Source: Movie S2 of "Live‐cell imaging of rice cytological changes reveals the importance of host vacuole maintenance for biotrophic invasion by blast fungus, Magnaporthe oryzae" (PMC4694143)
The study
The authors use rice and fungal lines expressing fluorescent proteins to follow structures inside rice leaf sheath epidermal cells as the fungus infects them, using a long-term confocal time-lapse method.

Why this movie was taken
It follows host cytosol and fungus together at a single infection site. Sliced inner epidermis of transgenic rice leaf sheath expressing AcGFP1 in the cytosol (cyto-GFP line; the paper also reports signal in the nucleus) was inoculated with spores of a compatible (virulent) strain expressing mCherry in the fungal cytosol (TmC line). Plant cells contain a large central vacuole, so the space occupied by cytosolic GFP also gives indirect information about the vacuole. Left: mCherry (fungus); middle: GFP (rice cytosol); right: merge, fungus magenta and rice green. Each frame is a projection of a confocal z-series. 91 frames, one every 20 min, from 18 h after inoculation for 30 h. Scale bar 20 µm.

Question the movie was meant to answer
How is the host cytosol distributed over time in the rice cells as the fungus grows, and does this differ between cells?

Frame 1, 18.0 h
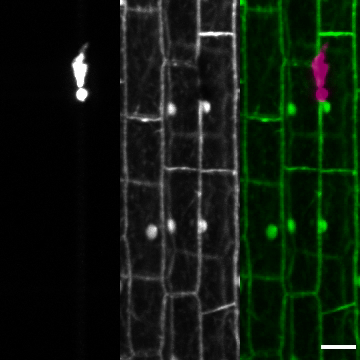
The system is a row of living rice sheath epidermal cells facing a fungus that must feed on them alive before it kills them. Each rice cell is mostly vacuole, so its AcGFP1-filled cytosol is squeezed into a thin layer along the walls, with faint strands that probably cross or skirt the vacuole. The nuclei are bright because GFP this small can pass through nuclear pores. The dark cell interiors therefore report large, intact vacuoles.

The fungus is still at the entry stage. The tapered mCherry-filled body is the spore, and the round cell at its end is the appressorium, which in this species builds turgor to drive a peg through the cuticle and wall. It sits over the boundary between two cell files, close to one host nucleus. No invasive hypha is visible, though a peg could be hidden. The nearby nuclei lie about mid-cell, as in cells farther away, so this frame gives no evidence of recruitment to the attack site. The missing cytosol signal beneath the spore is probably optical shading rather than cytosol loss.

The movie will test whether host cytosol and vacuole stay organized as hyphae grow, and whether invaded cells differ from their neighbours.

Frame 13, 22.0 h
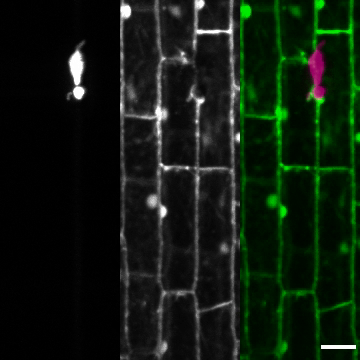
The fungus has breached the rice wall. By 22.0 h a thin mCherry-filled hypha curves out from beside the appressorium into the cell of the middle file, so this is now the invaded cell. Its host responded locally first: a crescent of cytosolic GFP appeared along that side of the appressorium by 20.7 h, persisted, and then extended a branch alongside the emerging hypha. Host cytosol probably streamed to the penetration point, either as basal defence or to supply membrane around the intruder. In compatible infections, known from other work, hyphae stay wrapped in host-derived membrane, but this marker cannot show that.

The invaded cell's interior is still dark with a thin cortical rim, so its large vacuole appears intact. Its nucleus sits by the opposite side wall, while the neighbour's moves away from the appressorium, back, and away again. Nuclei in uninvaded cells shift too, and cytosol clumps come and go elsewhere, so only the persistent accumulation at the entry site looks infection-linked.

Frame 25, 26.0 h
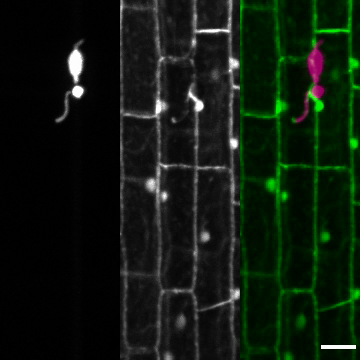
The fungus is now growing as a slim primary hypha inside its first rice cell. It extends fairly steadily to roughly 20 µm in projection, about 4 µm/h, and has not yet swollen or branched. The host stays organized around it: cytosolic GFP forms a compact cap that has stayed at the advancing tip since about 22.7 h, with only a faint sheath behind. Because mCherry shows no matching tip peak, bleed-through is unlikely. In other work, a biotrophic interfacial complex, where effectors gather, sits at the tip of the primary hypha [PMC5270211] and is associated with host cytosol [PMC4802709]; the cap fits, but no marker here confirms it.

The crescent at the entry point brightens too, so host cytosol remains concentrated there. The invaded cell keeps its dark interior, thin rim and stationary nucleus, consistent with the hypha indenting an intact vacuole. The uninvaded neighbour's nucleus shuttles: it touches the appressorium side at 22.3, 23.0–23.3, 25.3 and 26.0 h and is elsewhere in between, sometimes several micrometres away. Repeated returns suggest attraction to the attack site, although nuclei elsewhere also roam.

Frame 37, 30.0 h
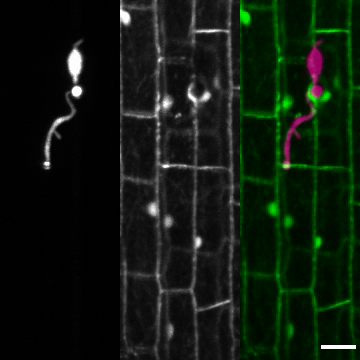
The fungus switches from a slim primary hypha to a thicker invasive hypha. The segment that grows past its 26.0 h tip is visibly wider by 27.3 h, advances at roughly 10 µm/h, and reaches the cell's end wall by about 28.7 h. It then stalls there; by 30.0 h a thin side branch has sprouted behind it, and cytosolic GFP brightens where the tip meets the wall. Whether it is preparing to cross is not yet clear.

The host's GFP cap does not follow the new tip. It stays as small patches beside the slim-to-thick transition, which strengthens the earlier guess: in other work the biotrophic interfacial complex is left subapically in just this way.

The invaded cell retains its thin cortical cytosol, compact nucleus and dark interior, so its large vacuole probably remains intact. Cytosol now rings much of the appressorium, including a mass in the neighbour that comes and goes, probably its roaming nucleus.

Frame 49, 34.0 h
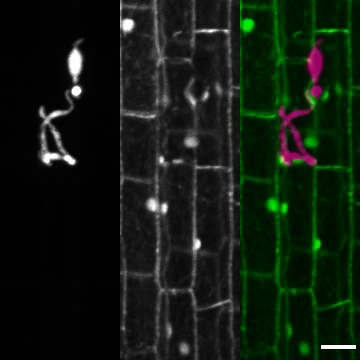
The fungus now fills its first cell by branching rather than leaving it. The side branch grows to the end wall by about 32 h, the stalled first tip extends along that wall, and both tips thicken. Another branch shoots back toward the entry end between 33.3 and 34.0 h, and no hypha has clearly crossed.

Until 33.0 h the host stays alive and responsive: cytosol rings the stalled tip and thickens along the contacted wall. Some of that may belong to the next cell, whose nucleus approaches and then retreats.

The invaded cell then reorganizes within an hour. The tip ring and subapical patches fade by 33.3 h, its nucleus contracts to a small bright body at its long-held side wall by 33.7 h and is gone from there by 34.0 h, and most of the end-wall cytosol breaks into fragments. A rounded body near the opposite wall at 34.0 h is probably not that nucleus: a similar body is already present at 33.7 h while the contracted nucleus is still in place, and another crossed at 31.7 h, so it may be a nucleus in another layer of the projection. Uninvaded cells keep sharp cortical cytosol, so bleaching is unlikely. I suspect the vacuole is failing and the cell is beginning to die, but the interior has not filled with GFP, so rapid cytosol redistribution remains possible.

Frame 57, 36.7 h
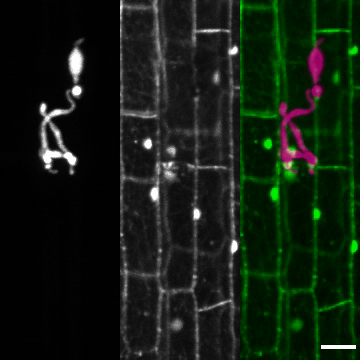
The first invaded cell now appears to die, and the fungus moves into the next living one. The invaded cell's cytosol rounds into short-lived, dimming masses at 34.3–34.7 h, including one below the appressorium, and these are gone by 35.0 h along with the entry-site crescent. As they vanish, a faint uniform GFP haze fills the cell's formerly dark interior while the lumens of cells beside and below it barely change. This strengthens the suspicion of vacuole failure: the small amount of remaining GFP probably mixed with vacuolar sap, although autofluorescence of a dying cell could add to it. A dim round body keeps shifting over the cell until 36.7 h, but it is probably a nucleus in another layer, not the dead cell's. The end wall, now lined mainly by the next cell's cytosol, arches a few micrometres into the invaded cell until about 36 h, suggesting that a turgid neighbour is pushing on a cell that has lost pressure.

The hyphae barely lengthen at first, though their tips at this wall stay swollen. A short nub forms at one site from about 35.0 h, and narrow hyphae are visible beyond the wall at two places by 36.0–36.7 h. The next cell gathers cytosol, perhaps with its nucleus, around that first nub at 35.0 h; this becomes a radiating cluster around the entering hypha, while the second site has little. Its cortical cytosol persists, so biotrophy probably restarts here. Nuclei of adjoining cells approach and leave.

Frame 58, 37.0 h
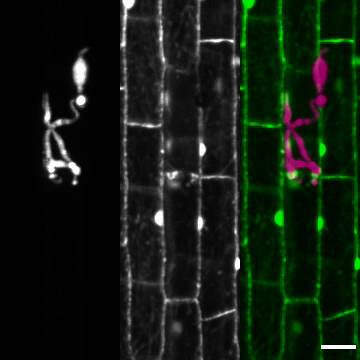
The next living cell now shows cytosol at both sites where hyphae have arrived. Patches of cytosolic GFP lie beside the second hypha, which had little around it at 36.7 h, while the first cluster persists. The second cell's cytosol probably streams to each new intruder, as the first cell's did at entry, but the field and focus shifted between these two frames, so some of these patches may only now be in view. Its cortical rim and dark interior remain, so it appears alive with its vacuole intact, and neither hypha has visibly advanced.

Over the first cell, the dim round body is no longer where it was; its loss on refocusing fits a nucleus in another layer. Two faint patches lie along the hyphae instead, and could be cytoplasmic remnants or signal from another layer. The first cell's interior stays slightly hazier than the second cell's, in keeping with mixing of its contents. The backward branch looks about 15 µm longer, faster than any other hypha so far, so newly captured depth probably explains part of this. The right-hand neighbour's nucleus is back beside the dead cell, though again focus may contribute.

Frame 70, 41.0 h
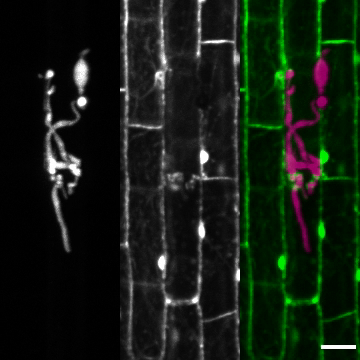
The fungus is now colonizing the second cell and breaching a third, repeating its pause before each fast phase. In the second cell, its hyphae stay short until about 39.3 h. One then breaks out as a slim, unbranched hypha that accelerates from about 12 to 30 µm/h, much faster than the first primary hypha. Host cytosol remains clustered around the bases of the hyphae, with no evident GFP cap at this running tip. The cortical rim and dark interior persist, so the second cell probably still lives with its vacuole intact.

In the first cell, the two faint GFP patches fade, fitting remnants of a dead cell. The backward branch keeps extending until about 38.3 h, supporting real growth earlier. Its tip swells at the side wall, waits about two hours, and by 40.7–41.0 h sends a thin process into the left neighbour. That cell gathers cytosol there with radiating strands, a local response while its cortex stays intact. The right neighbour's nucleus drifts along the shared wall and from 39.3–39.7 h lies beside the packed hyphae, possibly attracted by them.

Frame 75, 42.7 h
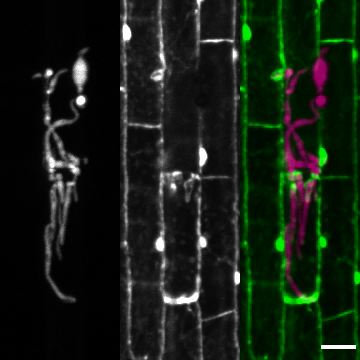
The second cell still looks alive while the fungus floods it with slim hyphae. The leading hypha keeps running at about 23 µm/h, meets the far end wall around 42.3 h, then slides along it while its shaft bows against the side wall, probably because growth continues against a blocked tip. Cytosolic GFP at this far wall brightens before the tip arrives: it is clearly up by 41.3 h, when the tip is still almost 20 µm short, and rises further on contact. Contact alone therefore cannot explain it; cytosol may be pooling at the cell's end as the vacuole begins to yield, although the cell beyond may contribute. Two more hyphae run at similar speed. Host cytosol stays concentrated at their bases, where paired lines sheathe one hypha, and the cortical rim and dark interior persist, suggesting that the vacuole is still largely intact.

In the left neighbour, cytosol tightens into a collar around a hypha that gains only a few micrometres. From 42.0 h a small mCherry-filled process also appears beyond the right side wall, beside the nucleus that had settled there, so the fungus is probably entering a fourth cell. The dead first cell, meanwhile, still supports growth of a new branch. A round GFP body appears over it at 41.3 h only, which supports nuclei from another layer passing through this view.

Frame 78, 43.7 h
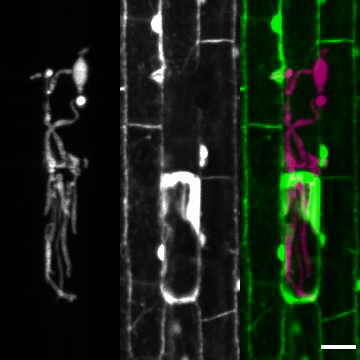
The second cell's vacuole now seems to be losing ground. Until 43.3 h its cytosol was a thin rim plus local accumulations, including a patch along the right side wall by 43.0 h that thickened around a growing hypha. By 43.7 h cytosolic GFP fills much of the entry end and a wedge down that wall, encasing the hyphal bases, while a smaller, rounded dark compartment remains toward the far end. Because GFP still reaches the wall, this is probably vacuole shrinkage or partial rupture rather than plasmolysis; rapid cytosol streaming could contribute. The retained boundary argues against complete collapse.

The fungus had already reached the far wall with a second hypha by 43.3 h, and others advance about 20 µm in the hour, so the host changes after extensive colonization.

In the left neighbour, a nucleus crosses from the far wall to the invaded side, while the cytosolic collar persists and the hypha barely lengthens. On the right, GFP gathers at the tiny process below the nucleus, supporting a fourth entry.

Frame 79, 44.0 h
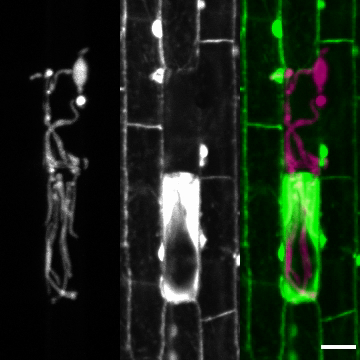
The second cell's cytosol keeps expanding at the expense of its vacuole, which supports shrinkage over a passing burst of streaming. Within 20 min, cytosolic GFP closes over most of the entry end, spreads down both side walls and thickens at the far wall, cutting the dark share of the cell from about a third to a sixth and leaving a tapered compartment. The cell's overall GFP signal also rises by more than half in this step, while the neighbours keep thin, steady rims, so the change belongs to this heavily colonized cell. In other work, a brighter dye signal in an enlarged cytosol marks rice cells on the way to death [PMC4802709]; here the cause of the brightening is unknown, and thicker cytosol filling the optical sections may be part of it. GFP still reaches the walls without obvious leakage, suggesting that the plasma membrane holds. Water and solutes may be leaving the vacuole through a failing tonoplast.

The compartment's entry-side edge is now graded. That could be a sloping vacuole seen in projection or GFP beginning to enter the vacuole, so rupture remains unproven.

The hyphae lengthen little, but their shafts draw together within the narrowing space, perhaps displaced by the swelling cytosol. In the left neighbour, the collar persists around a stalled hypha, and its cortex remains intact.

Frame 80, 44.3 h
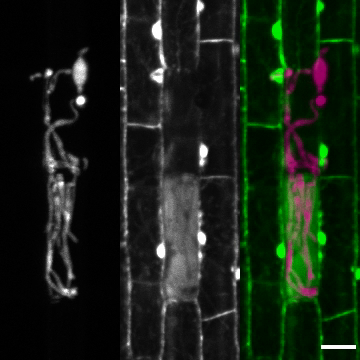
The second cell's vacuole has now almost certainly ruptured, and the cell is probably dying. Within 20 min its tapered dark compartment vanishes and cytosolic GFP spreads dimly through the whole cell, with hyphae excluding it as darker streaks. Shrinkage since 43.3–43.7 h was therefore the prelude, and this is the loss of the boundary between vacuole and cytosol that was unproven at 44.0 h.

Mixing with vacuolar sap would dilute GFP, and acid quenching, proteolysis or leakage through a failing plasma membrane could add to the drop; the marker cannot separate them. Neighbours keep bright nuclei and cortical cytosol, ruling out general bleaching. The far end wall shifts slightly inward, carrying the adjacent hyphal tips with it, consistent with turgor loss as in the first cell.

The fungus keeps its mCherry within intact hyphae that barely lengthen. The left neighbour retains its collar and rim, so death remains confined to the heavily colonized cell.

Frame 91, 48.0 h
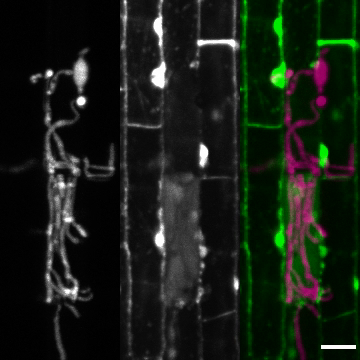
The fungus has spread out of the dead second cell and now sits in several neighbours, again pausing before it runs. Short processes poke through the far end wall by 45.7 h, about 1.4 h after the second cell's collapse, and the smooth cytosolic lining of the cell beyond breaks into clusters around them at the same time. In other work, hyphae likewise wait more than an hour after vacuole rupture before entering the next cell [PMC8248803]. These processes stay under about 10 µm until 47.0 h; one then runs at roughly 27 µm/h, while the dark interior suggests that the new cell's vacuole remains intact.

The right neighbour's process, small since 42.7 h, elongates from 46.0 h, follows the end wall to the far side by about 46.7 h and later turns along it, joined by a parallel hypha. This confirms the fourth entry. Hyphae also cross into the cell below it from about 45.3 h, where cytosol forms patches at the shared wall. A faint, probably deeper hypha extends leftward.

The upper-left hypha remains nearly stalled within a denser cytosolic mass, perhaps including the nucleus.

The dead cell's diffuse GFP halves by 45.0 h, then persists. With no vacuole re-forming, this supports irreversible rupture, with far more GFP retained than in the first cell.

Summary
The fungus feeds on living rice cells, and each of the two heavily colonized cells collapses before hyphae leave it for others. At 18.0 h the appressorium sat over healthy cells with thin cortical cytosol around large vacuoles. By 22.0 h a slim hypha had entered the first cell, where cytosol gathered at the entry site and then capped the tip. The hypha thickened by 27.3 h, leaving cytosol patches behind its new tip, and reached the end wall near 28.7 h before branching. The first cell's cytosol fragmented from 33.3 h and had mostly disappeared by 35.0 h, leaving a faint haze through the cell, probably marking death.

Hyphae appeared in the second cell at 36.0–36.7 h, paused, then ran at up to 30 µm/h from about 39.3 h. That cell kept its rim and mostly dark interior until 43.3 h, although cytosol thickened at its far end from about 41.3 h. Its vacuole space then shrank as its cytosol brightened, and at 44.3 h GFP spread through the whole cell, almost certainly reflecting vacuole rupture. Hyphae entered the left neighbour by 40.7–41.0 h and the right neighbour by about 42.0 h, both from the dead first cell, and the cell beyond the far end wall by 45.7 h.

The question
The movie answers this clearly for the second cell and partly overall. Invaded cells first keep a cortical rim with local cytosol at entry sites, tips or hyphal bases (30.0, 37.0 h). The second cell's cytosol then expands around a shrinking vacuole space (43.7–44.0 h) and becomes diffuse (44.3–48.0 h). The first cell instead fragments and loses most of its signal (34.0–35.0 h); only a weak diffuse signal then fills it, and no enlarged bright cytosol was seen, although 20 min sampling could miss one. Newly invaded neighbours show local accumulation, while uninvaded cells keep their rims, so distribution does differ between cells. In other work, vacuole shrinkage and rupture also precede spread, with rupture coinciding with cell death [PMC8248803]. Only one infection site is shown, and without a tonoplast marker the vacuole's state is inferred.

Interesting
1. The second cell's cytosol thickened at its far wall by 41.3 h, when the leading hypha was still almost 20 µm short. This may be the first sign of a yielding vacuole rather than a response to contact; the paper's Movie S3 also shows cytosol pooling at a cell end away from hyphae. By contrast, clusters at newly crossed walls appeared together with short hyphal processes (35.0, 45.7 h), so they do not show sensing before entry. Confidence is moderate, because the cell beyond may contribute. A tonoplast marker at shorter intervals would test it.

2. The two dead cells kept different amounts of GFP: the first only a faint haze, the second a clear diffuse signal for over 3.5 h. In Movie S3 a first-invaded cell turned clearly diffuse and faded over about three hours, so this is not simply first versus second cell. Plasma membrane failure may follow vacuole rupture at different delays. I am confident of the difference, less so of the cause; autofluorescence could add to the haze. Tonoplast and plasma membrane markers, propidium iodide and a pH-insensitive reporter would test it.

3. Hyphae pause after crossing, but the left neighbour's hypha stayed nearly stalled for about seven hours inside dense cytosol. This could be defence or slow biotrophic establishment. Confidence is low from one hypha. Callose staining, effector reporters and longer recording could separate these.

